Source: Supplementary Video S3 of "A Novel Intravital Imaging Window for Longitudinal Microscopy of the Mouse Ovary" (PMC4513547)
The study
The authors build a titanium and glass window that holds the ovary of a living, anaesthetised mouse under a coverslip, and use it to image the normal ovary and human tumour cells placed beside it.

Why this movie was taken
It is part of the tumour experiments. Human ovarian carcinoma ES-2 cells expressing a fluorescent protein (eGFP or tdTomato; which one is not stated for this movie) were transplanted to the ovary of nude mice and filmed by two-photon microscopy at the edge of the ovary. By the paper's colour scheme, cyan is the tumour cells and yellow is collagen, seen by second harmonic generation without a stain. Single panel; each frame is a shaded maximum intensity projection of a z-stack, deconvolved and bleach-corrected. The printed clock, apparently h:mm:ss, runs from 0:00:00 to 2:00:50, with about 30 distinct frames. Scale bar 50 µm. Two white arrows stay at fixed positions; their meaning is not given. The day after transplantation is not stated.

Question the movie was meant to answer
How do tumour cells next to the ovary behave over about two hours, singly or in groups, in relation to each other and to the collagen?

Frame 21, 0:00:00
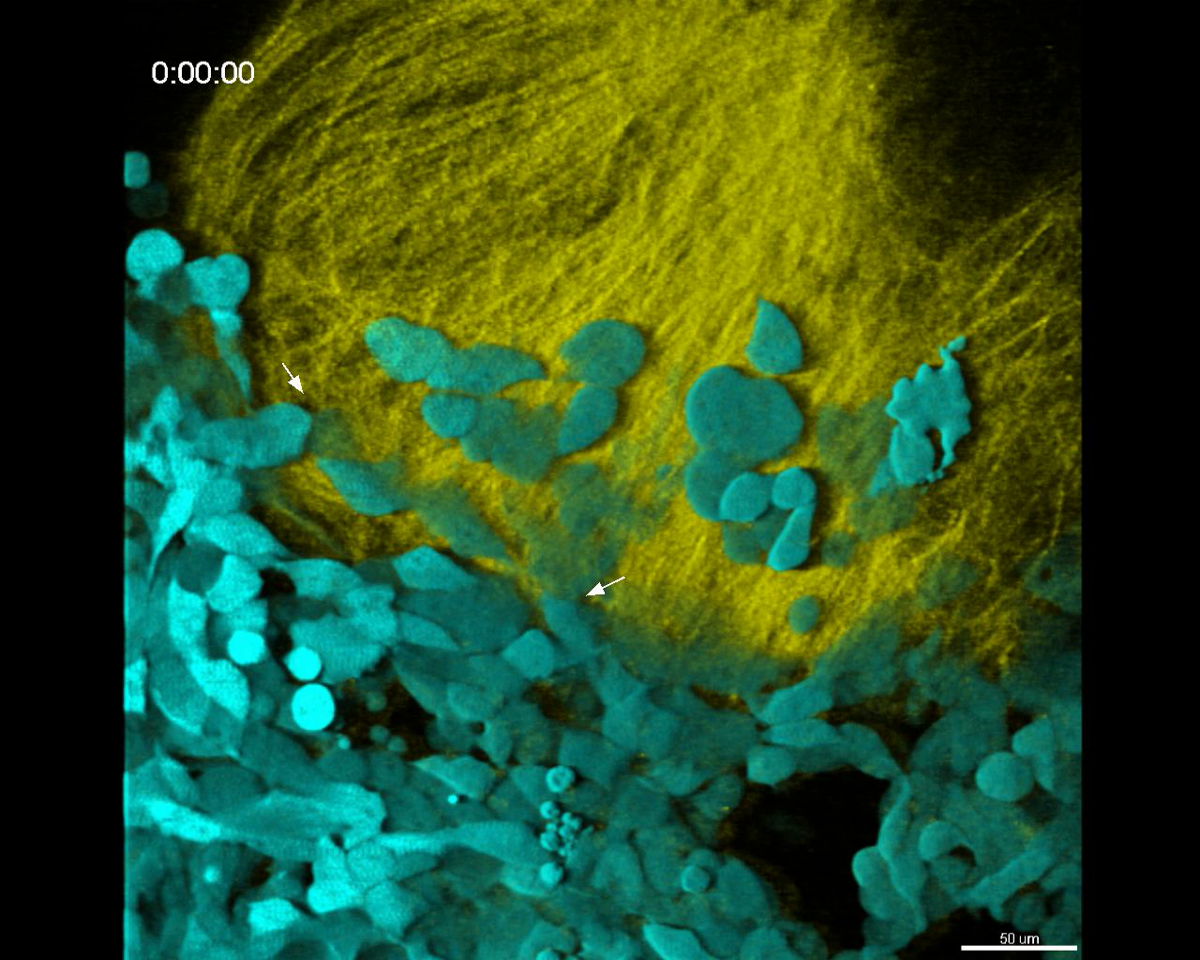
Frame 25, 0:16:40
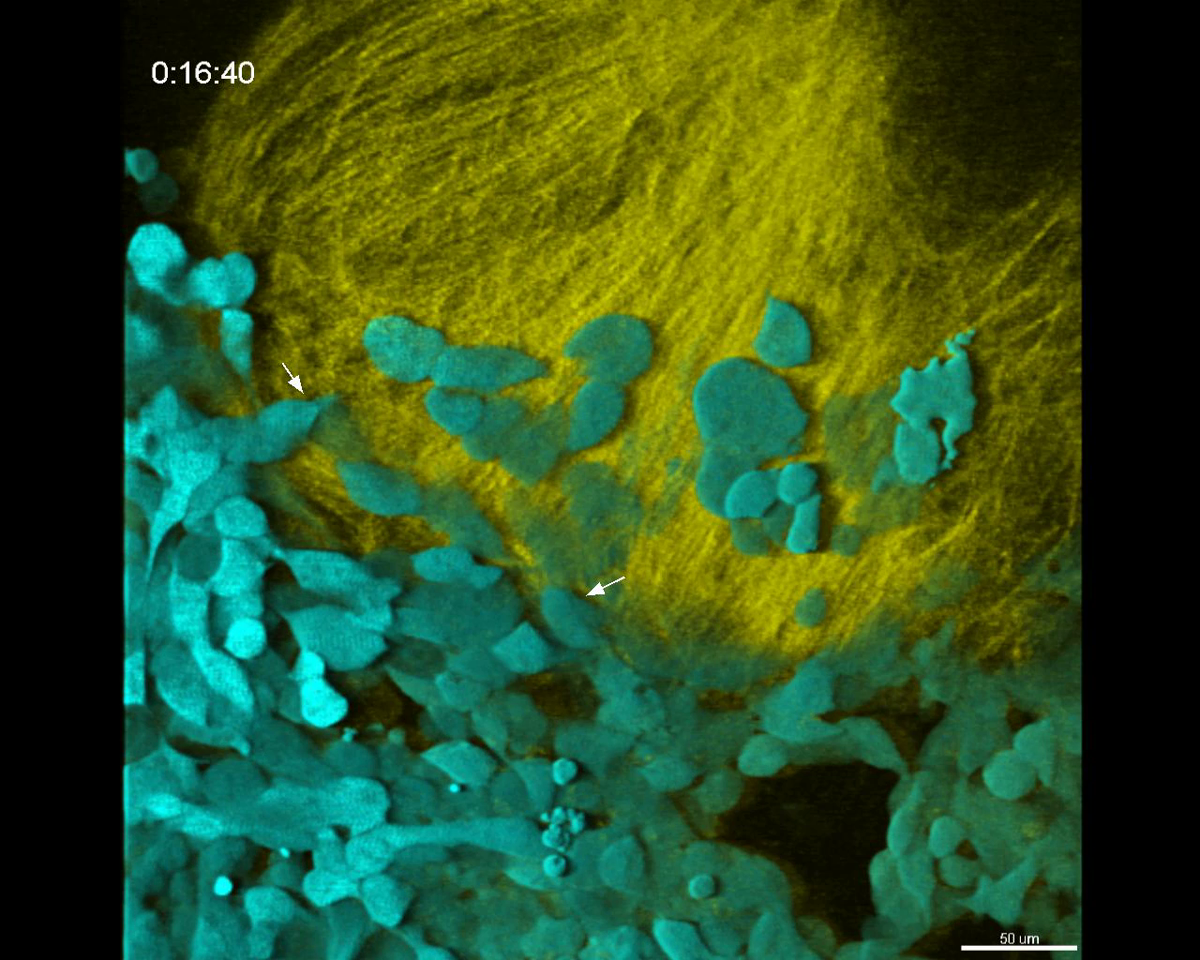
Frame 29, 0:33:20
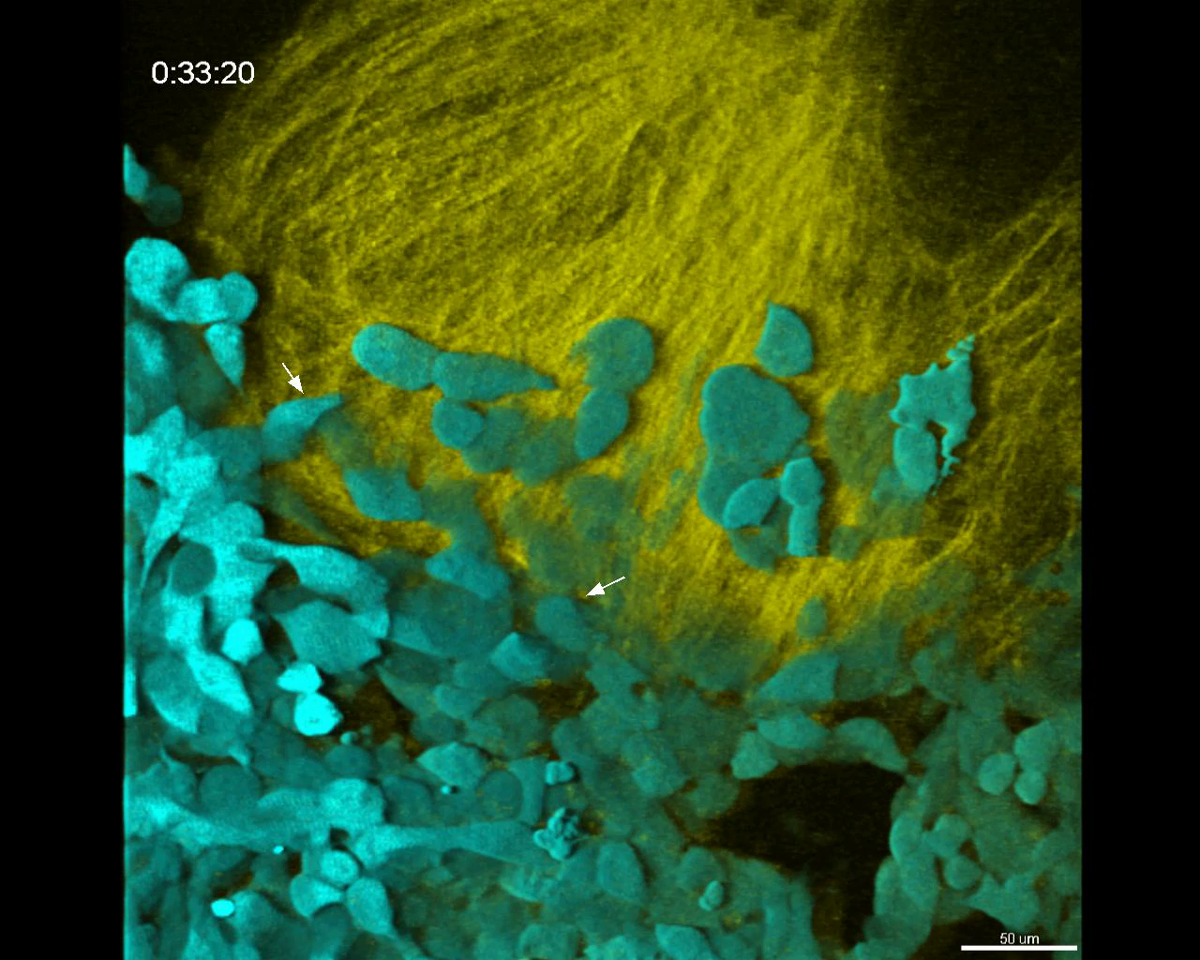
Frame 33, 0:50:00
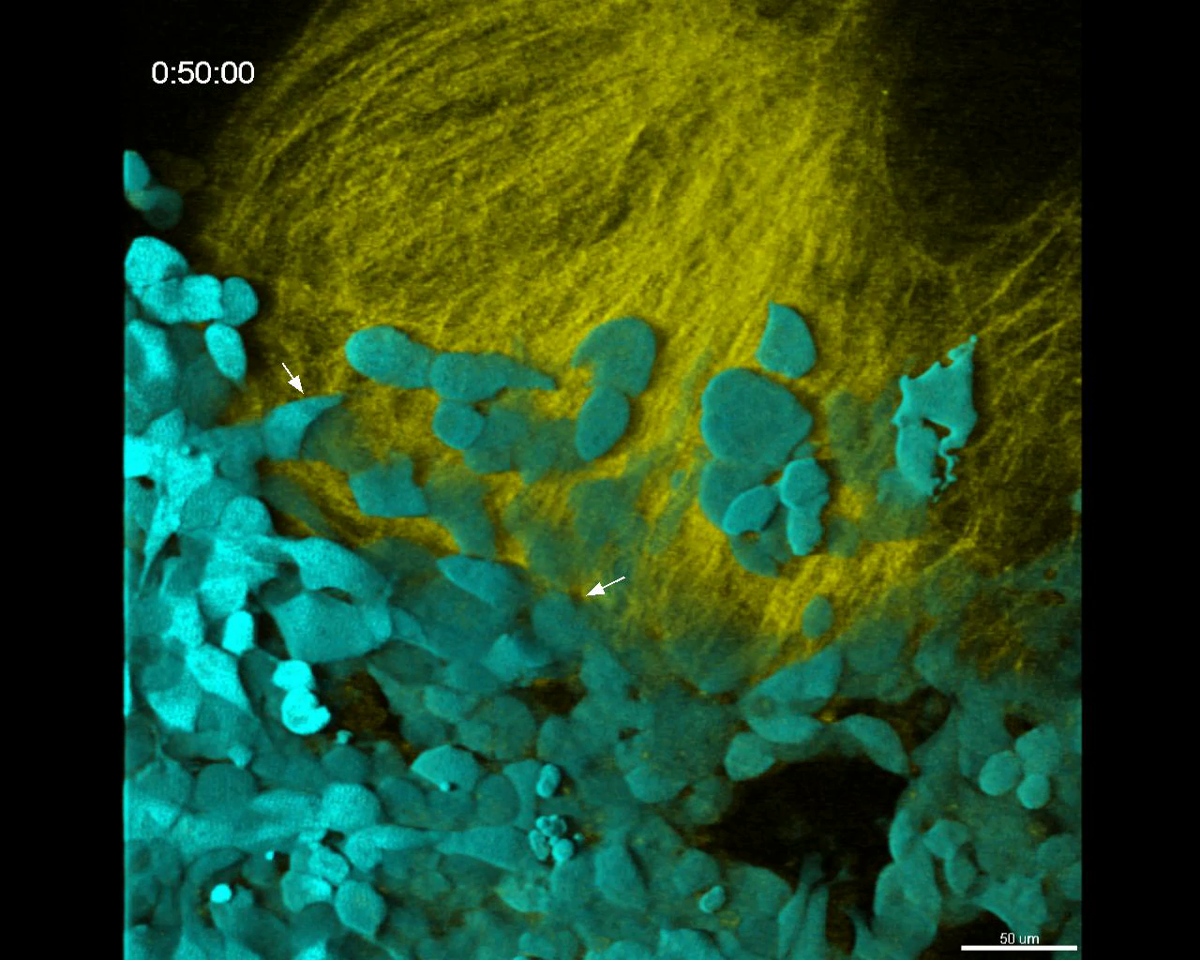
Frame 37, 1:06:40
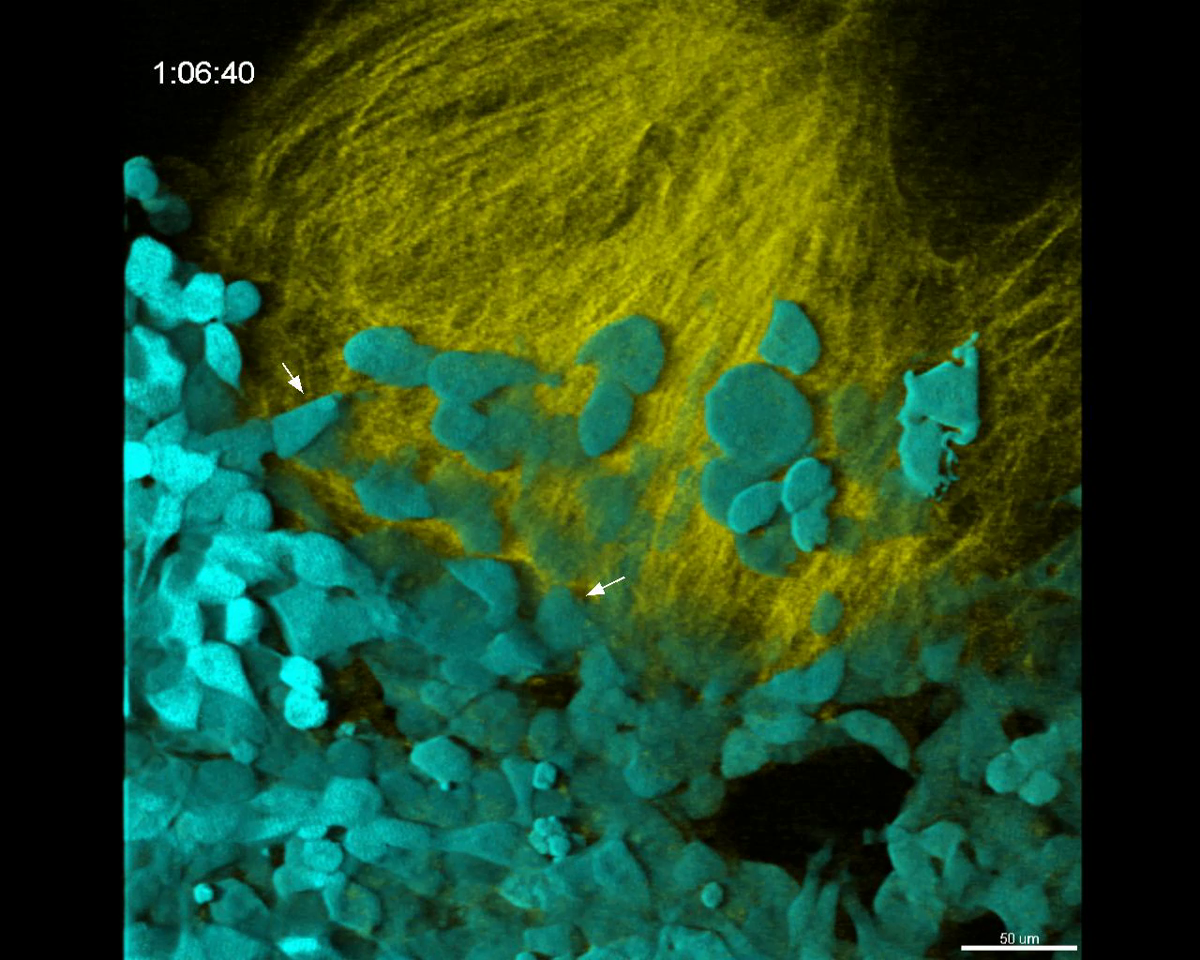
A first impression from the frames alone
Tumour clusters over the collagen do not travel with the collagen beneath them. Seen: the collagen shifts as a sheet by about 13 µm away from the arrowed side over two hours (measured in the notes). The clusters over it keep roughly their places relative to the colony. Their outlines are also unusually smooth and sharp. Inference: these cells may not be gripping the collagen. They could be held by the coverslip, by a fluid film, by an unlabelled layer such as surface epithelium, or by cell-cell links to the colony. If so, cells that look like the invasive front would be resting on another surface. Alternatively, the collagen lies deeper and only tilt or sliding separates the two layers in projection.

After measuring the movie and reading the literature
Only some tumour cells ride drifting ovary collagen
Over two hours the ovary's collagen slides about 14 µm under the microscope; roughly half of the tumour cells tracked over it shift a similar distance sideways, while a small cluster and a few other cells stay behind.

The test that would settle what these cells rest on, their depth relative to collagen and glass, cannot be run: the movie is a shaded projection. What follows is lateral motion only.

The collagen does slide. Masked tracking gives about 10-16 µm to the right, and an independent first-to-last search gives a median of 13.9 µm in 35 reliable patches of 81. The sheet moves nearly as one piece, with about one degree of rotation and about 1% strain. I infer an organ settling or turning under the window rather than matrix hauled in by tumour cells. It is not simple stage drift: the colony's mean shift is -1.5 µm.

The claim that the clusters stay with the colony is true for some cells only. My first tracking had 11 of 19 cells moving at least three quarters of the collagen distance in x. Repeating it with several box sizes and starting points lowered this to 8 of 19; five lag and six stay. Counting both directions, only 5 of 19 end within 4 µm of the collagen. So neither 'the clusters do not travel' nor 'most cells ride' holds. The riders in x include the central pair M1 and M2, the large right-hand cell and a small disc; those staying are the left cluster, low right cells and the cell at the second arrow.

The left cluster is not simply parked. Its left edge advances about 14 µm, its outlines change, and it parts from M1, which shifts right. Crawling is my preferred account at even odds; being held by glass, an unlabelled layer or neighbours remains open, because its slip nearly cancels the collagen shift.

Smooth outlines are weak evidence after deconvolution and shaded rendering, and sharp and dim cells occur among both riders and non-riders.

Video S4 shows a mixed pattern too: collagen moves about 18 µm in two hours, and of nine cells four keep within about 5 µm of it, three differ moderately and two edge cells differ strongly. The local collagen tracks there are weak.

The paper says some cells are attached to collagen and others move, and its orthogonal views, from other fields, show cells above and within collagen. It does not measure the sheet's motion. One caution follows: the first arrowed cell moves about 19 µm in x while the collagen near it moves about 12.5, so about two thirds of its apparent advance in that direction equals tissue shift. Slow drift and its correction are known in intravital imaging. The finding as written scores low; what is left is a count of mixed coupling whose cause is untested.

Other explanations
1) First reader: the clusters as a group rest on another surface (glass, film, unlabelled layer). FOR: 6 of 19 tracks stay and 5 lag. AGAINST: 8 of 19 ride in x, including M1, M2 and Rbig among the clusters. 0.05 for all clusters; 0.3 for L and the low right cells. Untested without depth. 
2) L is tethered to the colony by cell-cell links. FOR: colony has no net shift. AGAINST: margin cell A and arrow-1, nearer the colony, move right about 10 and 19 µm. 0.15. 
3) Tilt, roll or parallax between depths. FOR: rim lost, slight rotation. AGAINST: sharp and dim cells occur both among riders and among non-riders, but brightness is a poor depth measure. 0.25 as a contributor. 
4) Stage drift or registration. Contributes shared jitter (colony steps correlate 0.72 with collagen), not the net difference. 0.03. 
5) Tumour traction dragging the sheet. AGAINST: near-rigid motion with about 1% strain. 0.03.

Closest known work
Nearest: PMC4513547 (opened), same movie; it reports attached, stationary and moving cells and cells above the mesothelium, without measuring collagen motion. Left as new: only the number, a collagen shift of about 14 µm with 8 riding, 5 partial and 6 staying of 19 tracks. PMC3543396 (passages opened): drift in intravital two-photon movies corrected by affine alignment, needing a stable reference; same kind of problem, other organs. PMC7854660 (passages opened): collagen displacement tracked directly around spheroids; there it contracts toward the spheroid, here it is near-rigid. PMC12110144, PMC6769856 (abstract openings only): mesothelial clearance by spheroids, relevant to an intervening layer.

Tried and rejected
My first statement that most cells ride (11 of 19): withdrawn after the box-size and start-offset test gave 8 of 19, and 5 of 19 within 4 µm in both directions. Stage drift as cause of the net offset. Repeated frames. Sorting riders by sharp or dim look. Step correlation as proof of coupling (colony also correlates 0.72). Traction as source of the shift. Seven literature searches found no paper making this comparison, weak evidence because only titles and abstracts are searched.

